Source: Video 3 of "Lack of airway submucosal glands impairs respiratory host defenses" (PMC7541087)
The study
The authors use CRISPR/Cas9 to disrupt EDA, a gene that initiates gland development, in pigs. They compare newborn EDA-KO and wild-type piglets to test what submucosal glands contribute to airway defense, including mucociliary transport.

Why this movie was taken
It is the wild-type example from an ex vivo transport assay. A tracheal segment was removed from a newborn wild-type pig, submerged in saline at 37 °C and treated with methacholine to stimulate gland secretion. A 500 µm metallic (tantalum) sphere was placed on its surface. Fluorescent nanospheres label mucus (red). The reflected-light channel (grey/white) shows the sphere; in related images of this study, a white spot in the middle of the field is reflected light. Single panel, confocal microscope, 10X lens. About 30 s of real time is compressed to 6 s; many frames in the file are repeats. No clock is printed. Scale bar 500 µm.

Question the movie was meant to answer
What does a sphere placed on this airway surface do over time, and how does the labeled mucus behave in relation to it?

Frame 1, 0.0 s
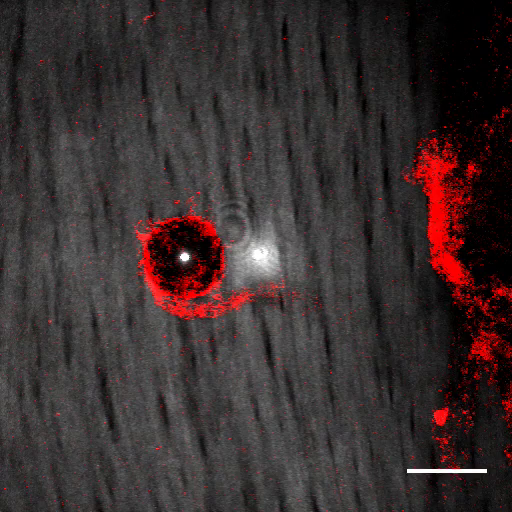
This is a living airway surface whose job is to clear what lands on it. Ciliated cells beat in coordinated waves, goblet cells add surface mucus, and submucosal glands beneath the epithelium secrete fluid and mucus through ducts. In other pig studies, gland mucus emerges as strands that cilia pull up the airway and that can catch and drag particles. Methacholine, a cholinergic agonist, imitates the nerve signal that drives gland secretion. Because the tissue is submerged, there is no air-liquid interface whose surface tension could hold the sphere down. The dense metal sphere is a heavy load, testing whether cilia and mucus together can move something this large.

At this moment, mucus is already attached to the sphere: nanosphere-labelled material forms a nearly complete collar, thickest along one side and drawn out into a short tail across the epithelium. A much larger mucus band lies separately near the edge of the tissue in focus, while most of the surface carries only scattered specks, so labelled mucus is gathered in patches rather than spread as a continuous sheet. The fine parallel streaks in the epithelium probably follow the tracheal long axis. Individual cilia are not resolved, and one frame cannot show whether the sphere is moving or the tail is pulling it.

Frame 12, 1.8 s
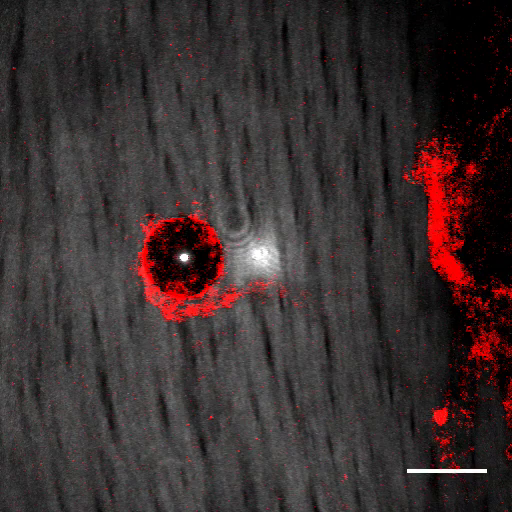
The airway has not yet carried the sphere anywhere: over nearly 2 s its highlight shifts by only about 5 µm, 1% of its diameter, against the streaks in the epithelium. The mucus attached to it is being reworked, though. Material in the tail slides several tens of micrometres toward the sphere, and the thick side of the collar gathers into a bulkier clump whose densest part shifts around the rim, away from the tail. Labelled specks over the sphere's face turn about 10° clockwise with the collar and also roll about 10° toward the clump.

The mucus coat is therefore rotating almost as one body around a load that stays in place. The sphere probably turns with it, although a coat slipping over smooth metal would look the same. Cilia pushing on the sphere's underside could drive this: the underside would be pushed one way and the top would roll the other, while weight or tethering prevents travel.

The large separate band barely changes, so it is probably anchored or beyond effective ciliary traction.

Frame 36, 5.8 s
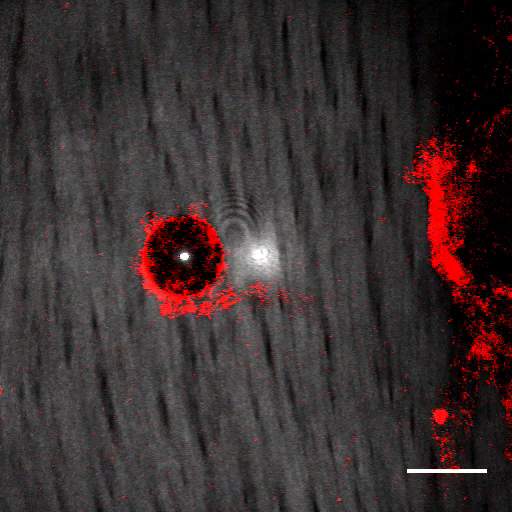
The airway still fails to move its load: over these 4 s the sphere's highlight shifts by only about 1% of its diameter relative to the epithelial streaks. In other newborn pig airways, surface liquid moves at about 3–10 mm per minute (PMC5596833), which would carry a free particle roughly 0.2–0.7 mm in this time. Attached mucus is therefore not enough by itself to start transport here. Ciliary force may be too weak against the sphere's weight and friction, or the mucus may be tethering it to the surface. Cilia are unresolved, so weak beating also remains possible.

The mucus stays attached and changes only slightly. The clump beside the sphere becomes a little thinner and more broken toward the tail, which suggests slow, soft deformation. The turning of the coat nearly stops, with only about 2–3° more in the same clockwise sense, so whatever rotated it earlier has weakened or met more resistance. The large separate band also holds its shape and place, consistent with anchoring. This single wild-type run cannot show what gland loss would change.

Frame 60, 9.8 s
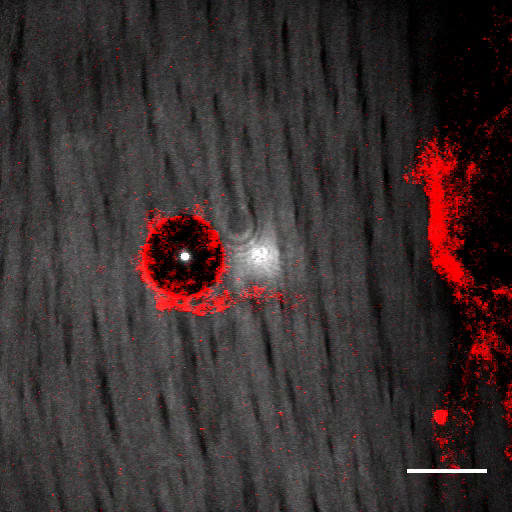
The airway still holds its load in place: the sphere's highlight shifts by only a few micrometres against the epithelial streaks. Whatever force the cilia deliver through the attached mucus stays below what is needed to overcome the sphere's weight, friction or tethering.

The mucus remains the part that yields. Its coat continues to turn slowly clockwise, by about 4° over these 4 s, and the face specks roll about 3° further toward the clump. These are small shifts, but they keep the sense seen at the start. The patches of the clump and the near part of the tail slide some 20 µm away from the tail's tip, as if the turning coat were drawing the strand in, although the tail neither visibly lengthens nor breaks. This resembles a soft, cohesive gel being wound slowly around a load that cannot travel. Cilia under the sphere or slow fluid motion could drive it; the movie cannot separate them. The large separate band again keeps its shape, which supports anchoring.

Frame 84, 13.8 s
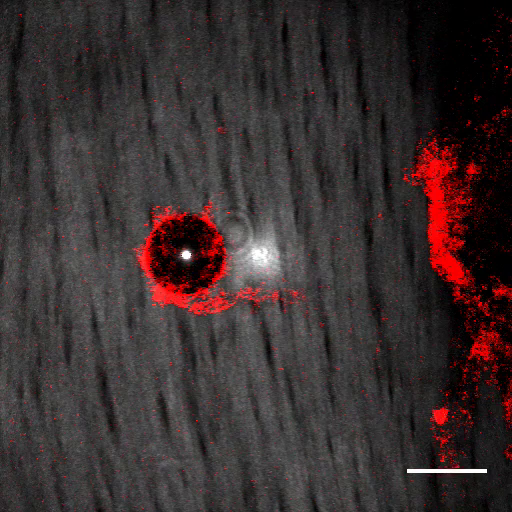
The sphere may be starting to yield, but the airway is not yet transporting it. Its highlight creeps roughly 10–15 µm, 2–3% of its diameter, toward the side where the tail lies and slightly along the epithelial streaks. The creep builds gradually, with most of the sideways part at the end, while the streaks hold still. It is far from clearance.

The mucus coat turns faster than before. The tufts on the far rim and the clump move clockwise by roughly 10°, and the specks over the sphere's face roll about another 10° toward the clump. Rim and face move as one shell, which makes turning of the sphere itself more likely, although a stiff coat sliding over still metal would look similar. One guess is that cilia push harder on the underside of the load, turning it in place and nudging it. The clump becomes denser on the side away from the tail, and the tail looks more continuous without clearly lengthening. The large separate band stays put, so it is not what drives the change.

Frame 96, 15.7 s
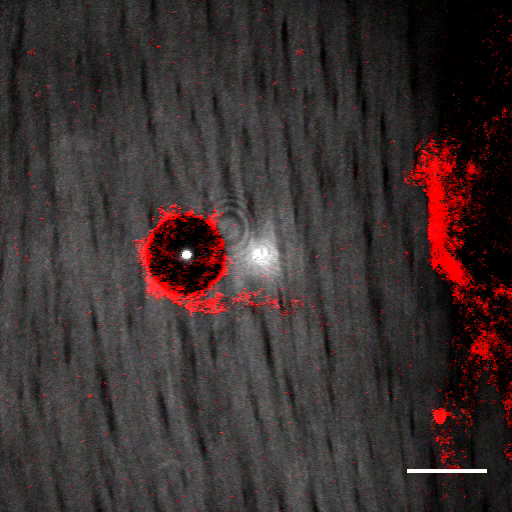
The mucus around the sphere is turning while the sphere stays in place, so the airway is reworking its load without carrying it away. The tufts on the far rim move toward the tail side, and the dense clump beneath spreads around the opposite flank. These shifts share one rotational sense, clockwise by roughly 8–10° in 2 s, faster than in the last interval. The specks over the sphere's face turn with them and roll a further 7° or so toward the clump. The sphere's highlight moves only a few micrometres, so the earlier creep has not developed into transport.

A push from cilia on the underside, somewhat off-centre, would both roll the load in place and pivot it before it slides. The shared motion of rim and face makes turning of the whole sphere plausible, but mucus slipping as a shell around still metal fits too. The tail stays attached and shifts slightly along the epithelial streaks, farther from the sphere's centre, without clearly lengthening. It may be a drive line or a tether. The large separate band remains anchored, so the rearrangement is local to the sphere's mucus.

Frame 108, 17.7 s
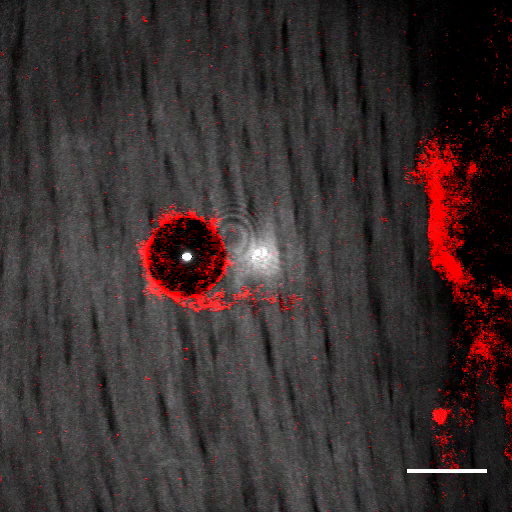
The airway still is not clearing its load, but the clockwise turning of its mucus coat stops and begins to reverse. The collar turns about 2° more and then about 2° back, and the clump shifts some 12 µm back toward the tail side. The coat's face keeps rolling toward the clump, by roughly 9°, so the drive on the load has not ceased; only the pivoting has turned around.

The sphere's highlight creeps about 10–15 µm along the epithelial streaks toward the clump, while the tail shifts a similar distance the opposite way, reversing its last outward move. The sphere still sits within a few percent of its diameter of its starting position.

One guess is that mucus wound around the sphere by the earlier turning is now tight enough to pull back, as an elastic gel would. A change in ciliary or fluid pull on the tail is another explanation. The tail stays joined, and its far end is no more extended than before, so no steady hauling is visible. The large separate band remains in place.

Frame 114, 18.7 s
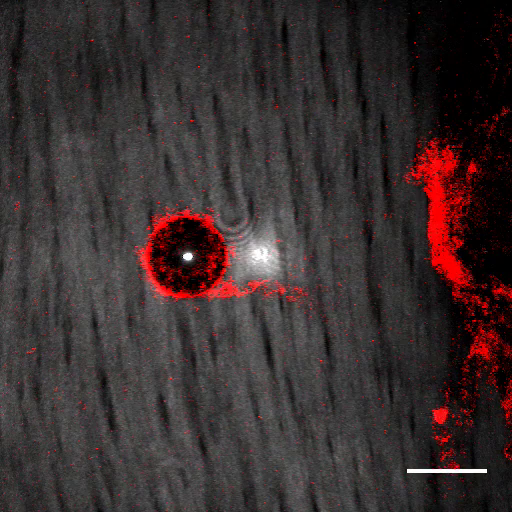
The mucus coat reverses its turning while its load stays put. Within about one second, the clump under the sphere slides some 100–175 µm around the rim toward the base of the tail, counterclockwise and opposite to the slow drift of the preceding 17 s. It leaves a thinner, smoother collar behind it. The specks over the sphere's face turn about 8° in the same new sense, less than the clump, so the loose mucus leads the coat. The tail swings about 60 µm along the epithelial streaks, becomes straighter and more continuous, and its far end reaches only slightly farther out. The sphere's highlight moves less than 10 µm.

This looks like slack gel being drawn into a tauter strand, probably by cilia or fluid pulling on the tail, perhaps helped by release of mucus wound up earlier. The tail may now pass force to the sphere more directly, but not yet enough to move it. Mucus shifting through the focal plane could exaggerate the thinning. The large separate band stays anchored.

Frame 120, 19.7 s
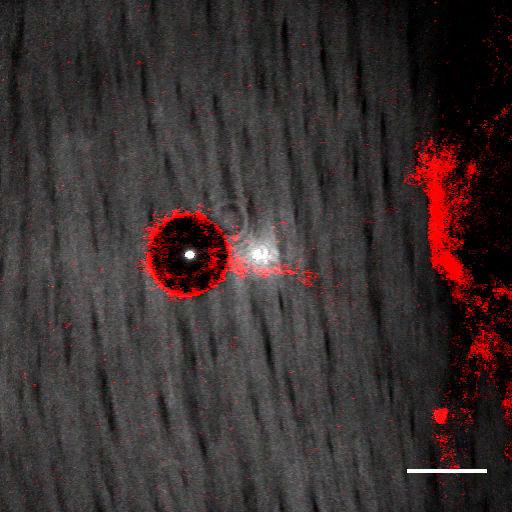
The mucus strand swings into line with its load, and the sphere yields slightly toward it. In this one second the tail's base slides roughly 150 µm around the rim, continuing the counterclockwise slip. The tail, which left the sphere almost tangentially, now leaves its flank and points away from a line near its centre, with its far end some 60 µm farther out. The sphere's highlight moves about 15–20 µm, toward the tail and along the epithelial streaks, while the streaks hold still.

A tensioned strand would probably align this way: an off-centre pull turns the collar until less force goes into torque and more into dragging. The specks over the sphere's face turn about 15° with the collar, nearly twice as much as in the last interval, so the coat is following the strand, perhaps with the sphere. Fluid sweeping a loose tail could look similar. The sphere's step is still only 3–4% of its diameter, so this may be the onset of traction but is not yet clearance. The large separate band stays put.

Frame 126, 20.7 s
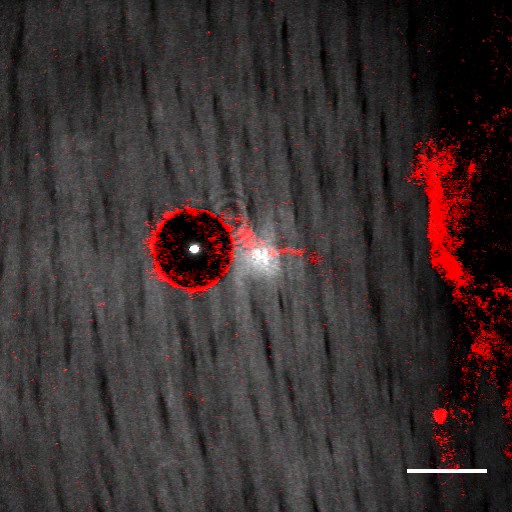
The airway is now shifting its load: the sphere moves about 45 µm, roughly 9% of its diameter, partly along the epithelial streaks and partly toward the tail, while the streaks hold still. This is its largest step so far and continues the direction of the last one, which makes traction more credible than rocking, though it is still short of clearance.

The mucus moves farther. The tail's base travels about 30° around the rim and its outer end shifts about 115 µm, both closer to the line of the streaks than the sphere's own course, as cilia beating along the tracheal axis might drive them. The base now leads the outer end and the strand bends, which weakens my idea that a taut tail was settling into line with the sphere. The specks over the sphere's face turn about 20° in the same sense, the fastest turning yet. Cilia may be pushing on mucus near the collar, turning it and perhaps the sphere as they drag both. The large separate band stays put.

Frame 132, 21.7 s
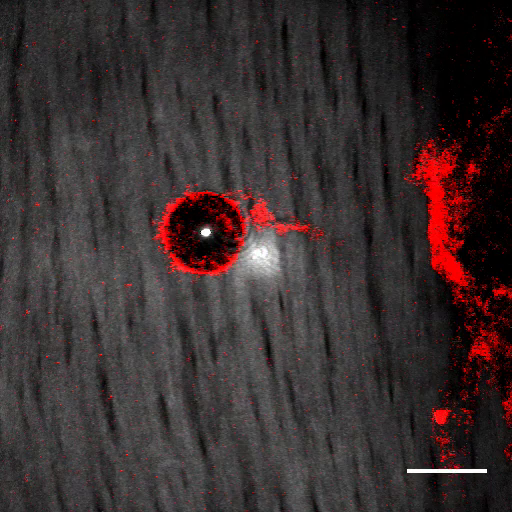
The airway has begun to transport its load. The sphere moves about 125 µm, roughly a quarter of its diameter and nearly three times its last step, while the epithelial streaks and the large separate band stay put. Three growing steps in roughly the same direction, oblique to the streaks, make rocking or settling unlikely.

The mucus travels farther than the sphere. The clump at the tail's base advances about 160 µm on the same oblique course and now stands some 25 µm farther off the rim, joined by sparser material, while the outer tail moves about 150 µm closer to the line of the streaks. Mucus leading and stretching away from the load fits a strand that cilia pull and that passes force to the sphere, although cilia beneath the collar or fluid flow could contribute. The clump gains only a few degrees around the rim, but the coat over the sphere's face still turns by more than 10°, so pivoting continues as translation takes over. The growing steps suggest that static friction or a tether has been overcome.

The tail now looks more like a drive line than a tether, and the early stillness like a delay before transport. In other newborn pig airways, large particles likewise stay still until strands gather on them (PMC13345036).

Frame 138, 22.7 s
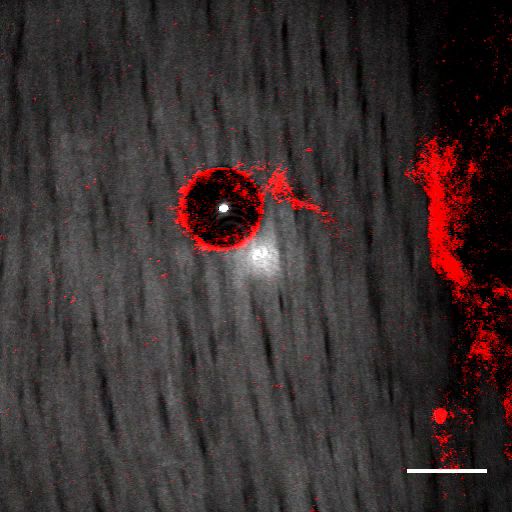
The airway is now carrying the sphere steadily. It moves about 185 µm, more than a third of its diameter and half again its last step, on nearly the same oblique course, while the epithelial streaks and the large separate band stay put. The step is still growing, but less steeply, as expected once static friction or a tether has been overcome and the remaining drag is viscous.

The sphere is dragged, with no sign that it rolls forward. A ball rolling over the epithelium would have turned its face forward by some 40° in this step, but the specks over its face show no such motion and only turn about 11° counterclockwise. The clump leads by about 220 µm and edges some 20 µm farther from the rim, so the link between mucus and load still stretches slightly. The tail's outer end moves only about 150 µm and swings back behind the clump.

A trailing tip is not what pulls the load, so I was too broad in calling the whole tail a drive line. Cilia probably act mainly on the clump and on collar mucus at the sphere's base, with the thin outer strand dragged along. Fluid flow could contribute.

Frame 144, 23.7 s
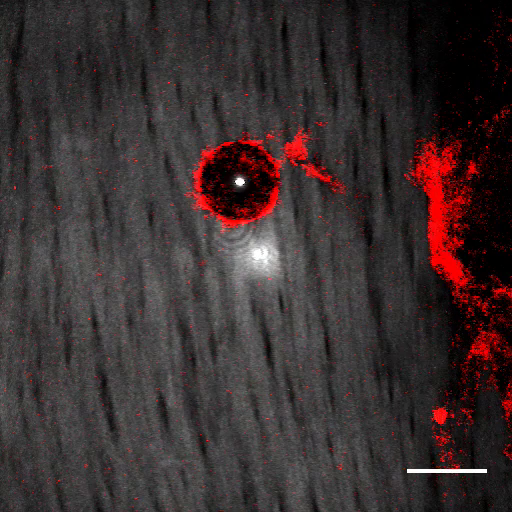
The airway now carries the sphere at a nearly constant pace. It moves about 190 µm, close to its last step of 185 µm, on a similar oblique course, while the epithelial streaks stay put. Levelling off suggests that the driving force is now roughly balanced by drag, probably viscous drag from mucus and fluid. Since the steps began to grow, the load has travelled about one full diameter, so this is sustained transport.

The clump again leads, advancing about 240 µm on nearly the same oblique course as the sphere and gathering into a denser mass. Its gap from the rim widens by roughly 30 µm, with only sparse labelled mucus between, so the link keeps stretching. The tufts on the far rim and the mucus along the trailing edge shift around the sphere in the same sense as the clump, by about 10°, and the specks over the sphere's face turn with them. The coat is therefore turning while it travels, probably with the metal. It leaves no obvious labelled trail, so the mucus moves with its load. Cilia pulling off-centre could explain both motions, although fluid flow remains possible.

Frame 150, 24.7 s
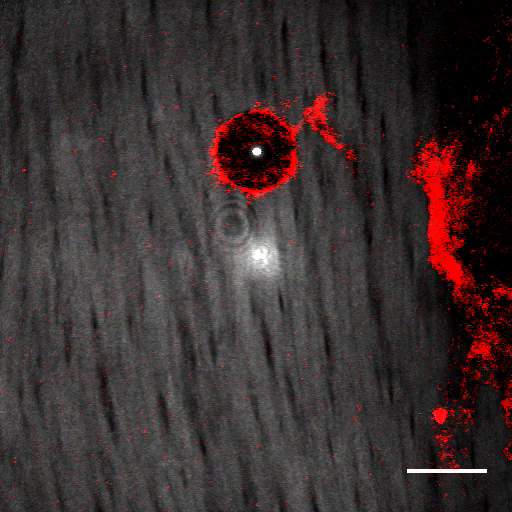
The airway keeps its load moving, slightly faster than before: the sphere advances about 220 µm on a similar oblique course, against 190 µm in the last step, while the epithelium and the large mucus band stay put. Since the steps began to grow, it has travelled roughly one and a half diameters. The pace is not quite level; cilia may still be gaining traction, or drag may vary along the path.

The clump leads again, by moving about 255 µm, and a thin labelled thread now visibly bridges its gap to the collar. That supports a cohesive gel able to pass ciliary pull to the sphere, although tension itself cannot be seen. The outer strand keeps up with the sphere but swings back behind the clump, as a passively dragged tip would. Rim tufts and face specks turn another 5–10° in the same sense as before, so slow turning continues alongside the carrying, and the face still shows no forward roll. The thread could be gland-derived, but the nanospheres do not distinguish gland mucus from goblet-cell mucus.

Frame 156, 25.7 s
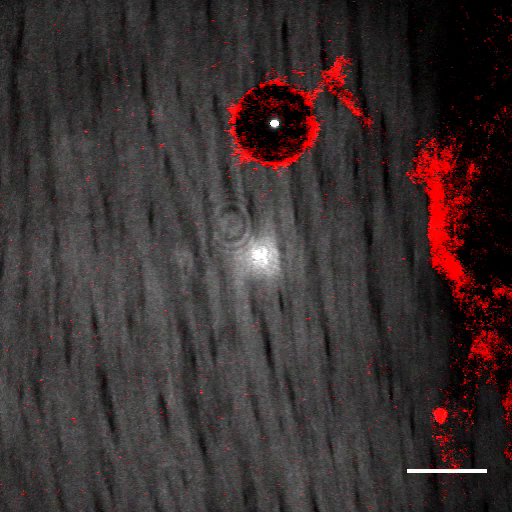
The airway keeps carrying its load at a roughly steady pace. The sphere advances about 210 µm on a similar oblique course, bringing its travel to nearly two diameters, while the epithelial streaks and the large mucus band stay put. The last four steps range only from about 185 to 220 µm, so driving force and drag are probably near balance. At one new image per labelled second, that is 11–13 mm per minute, at or slightly above the 3–10 mm per minute given for airway surface liquid in other pig work (PMC5596833).

The mucus still moves ahead of the sphere. The clump advances about 260 µm, at roughly 35° to the streaks and close to the sphere's own course, and its thread to the collar stays intact even as the clump draws farther from the rim. That supports a cohesive gel bearing load. The thread's attachment and the coat also turn about 10° in the same sense as before. An off-centre pull by cilia would explain both carrying and turning, though cilia acting directly under the collar or fluid flow could contribute. The outer strand keeps pace and straightens slightly, still apparently passive.

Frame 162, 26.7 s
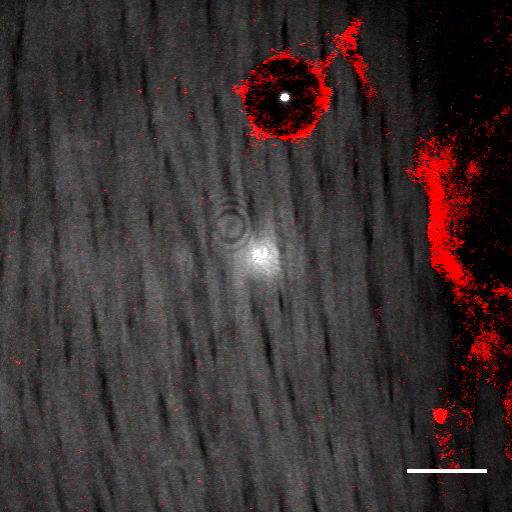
The airway goes on carrying its load, a little more slowly. The sphere advances about 170 µm, against 210 µm in the last step, on the same oblique course over stationary epithelium, for a total of more than two diameters. The drop of about a fifth fits a cilia-driven force near balance with a drag that varies along the path; one smaller step does not show that transport is failing.

The clump moves about 215 µm, drawing out into a point ahead of the sphere and standing some 40 µm farther off, while its thread to the collar stays unbroken. The mucus is therefore stretching as it leads, as a viscoelastic gel under load would. The outer strand swings closer to the line of the streaks with its tip trailing, more support for passive dragging. The collar's tufts turn another 5–10° in the same sense, so slow rotation still accompanies the carrying. Ciliary traction beneath the collar, or fluid flow, could still contribute.

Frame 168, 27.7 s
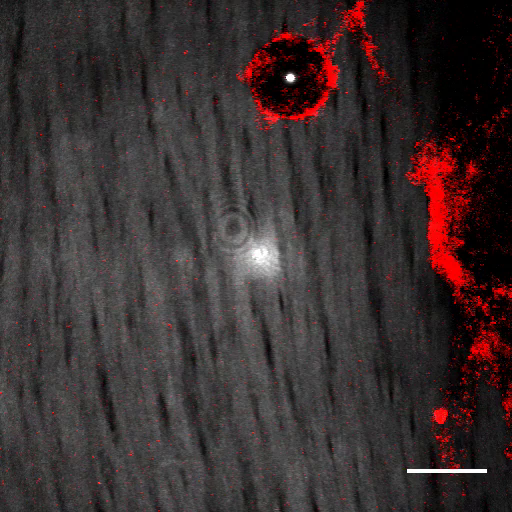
The airway still carries its load, but transport is slowing: the sphere advances about 125 µm, after steps of 210 and 170 µm, over stationary epithelium. Its total travel is now about two and a half diameters. Two successive declines are harder to dismiss as ordinary variation than I suggested, so drag has probably risen or less ciliary force is reaching the sphere.

The clump still leads, moving roughly 150–175 µm, although its front is now reaching the edge of the view. Its thread to the collar looks sparser and slightly longer but remains joined. A stretching, thinning gel could pass on less pull, though mucus leaving the focal plane would look similar. The collar's tufts turn another 5–10° in the same sense, so off-centre force still acts on the mucus, while the outer strand's tip keeps pace with the sphere, apparently dragged. The large band remains anchored, which argues against fluid flow strong enough to move all the mucus.

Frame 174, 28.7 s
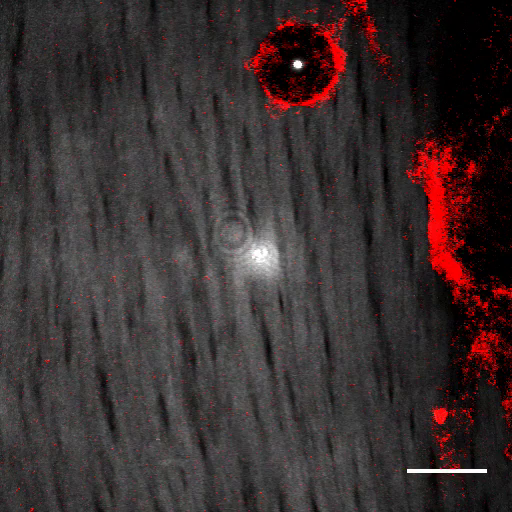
The airway keeps carrying its load, but transport slows for a third step running: the sphere advances about 95–100 µm, after 170 and 125 µm, on its oblique course over stationary epithelium. Its total travel is now roughly 2.7 diameters. Such a steady decline fits falling traction or rising drag better than random variation along the path, although the sphere has not stalled.

Most of the leading clump has now left the view. The part still visible, where the thread meets the outer strand, advances about as far as the sphere, and the thread remains joined though diffuse. The gel therefore shows no clear further stretching here, which gives no support to my idea that a thinning link is causing the slowdown. The clump itself may be meeting more resistance or weaker ciliary drive, but that cannot be judged out of view. The collar turns only about 3–5° further in the same sense, so its rotation appears to ease as well. The large band stays anchored.

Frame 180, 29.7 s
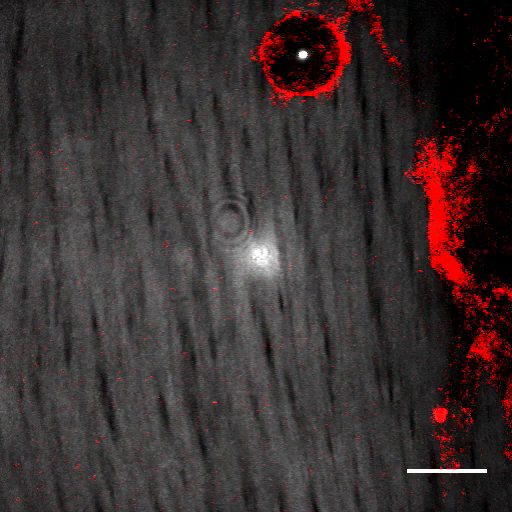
The airway still carries its load, but transport continues to fade: the sphere advances only about 70 µm, after steps of 125 and 95–100 µm, over stationary epithelium. Its total travel is now a little over 2.8 diameters. This fourth successive decline means that the near-balance of force and drag I described earlier lasted only briefly.

The mucus link now looks slacker. The visible part of the thread and outer strand moves less along the epithelial streaks than the sphere does, so the sphere closes slightly on mucus that once led it. This suggests that less pull reaches the load, perhaps because the clump has slowed or caught, or because the stretched gel is shortening. With the clump out of view, neither can be checked, and higher drag under the sphere remains possible.

The collar stays attached and turns at most a few degrees, so off-centre force also appears to ease. The large band remains anchored.

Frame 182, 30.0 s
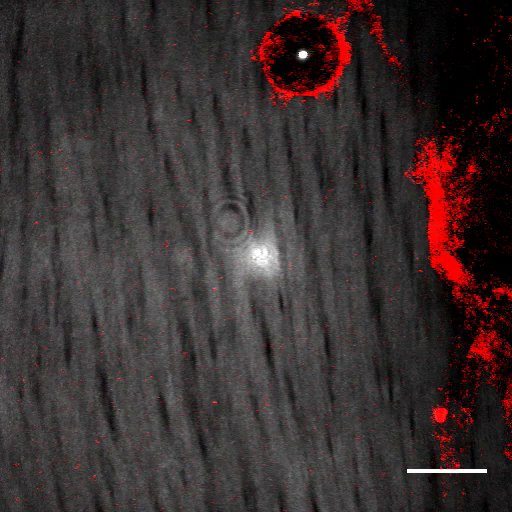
The sphere, its mucus collar and the thread beside it do not change at all over this short interval. It repeats the last image, so it does not show that transport has stalled. Whether the airway would have carried its load further, or the slowing would have ended in a stop, remains open.

Over the whole movie, this wild-type airway first turned the mucus coat slowly clockwise around a sphere that stayed in place, while the coat's face rolled away from the direction the sphere would later take. After about 17 s the turning reversed, the clump swung to the front, and sphere and coat were dragged together for nearly three diameters, speeding up, briefly levelling off and then slowing. The sphere showed no forward rolling. Labelled mucus stayed attached throughout and led the load during most of the run, which fits cilia pulling on a cohesive gel, while the large band elsewhere stayed anchored. Tension, ciliary beating and the share of mucus that came from glands were not seen directly, so the role of the glands depends on comparison with EDA-KO airways.

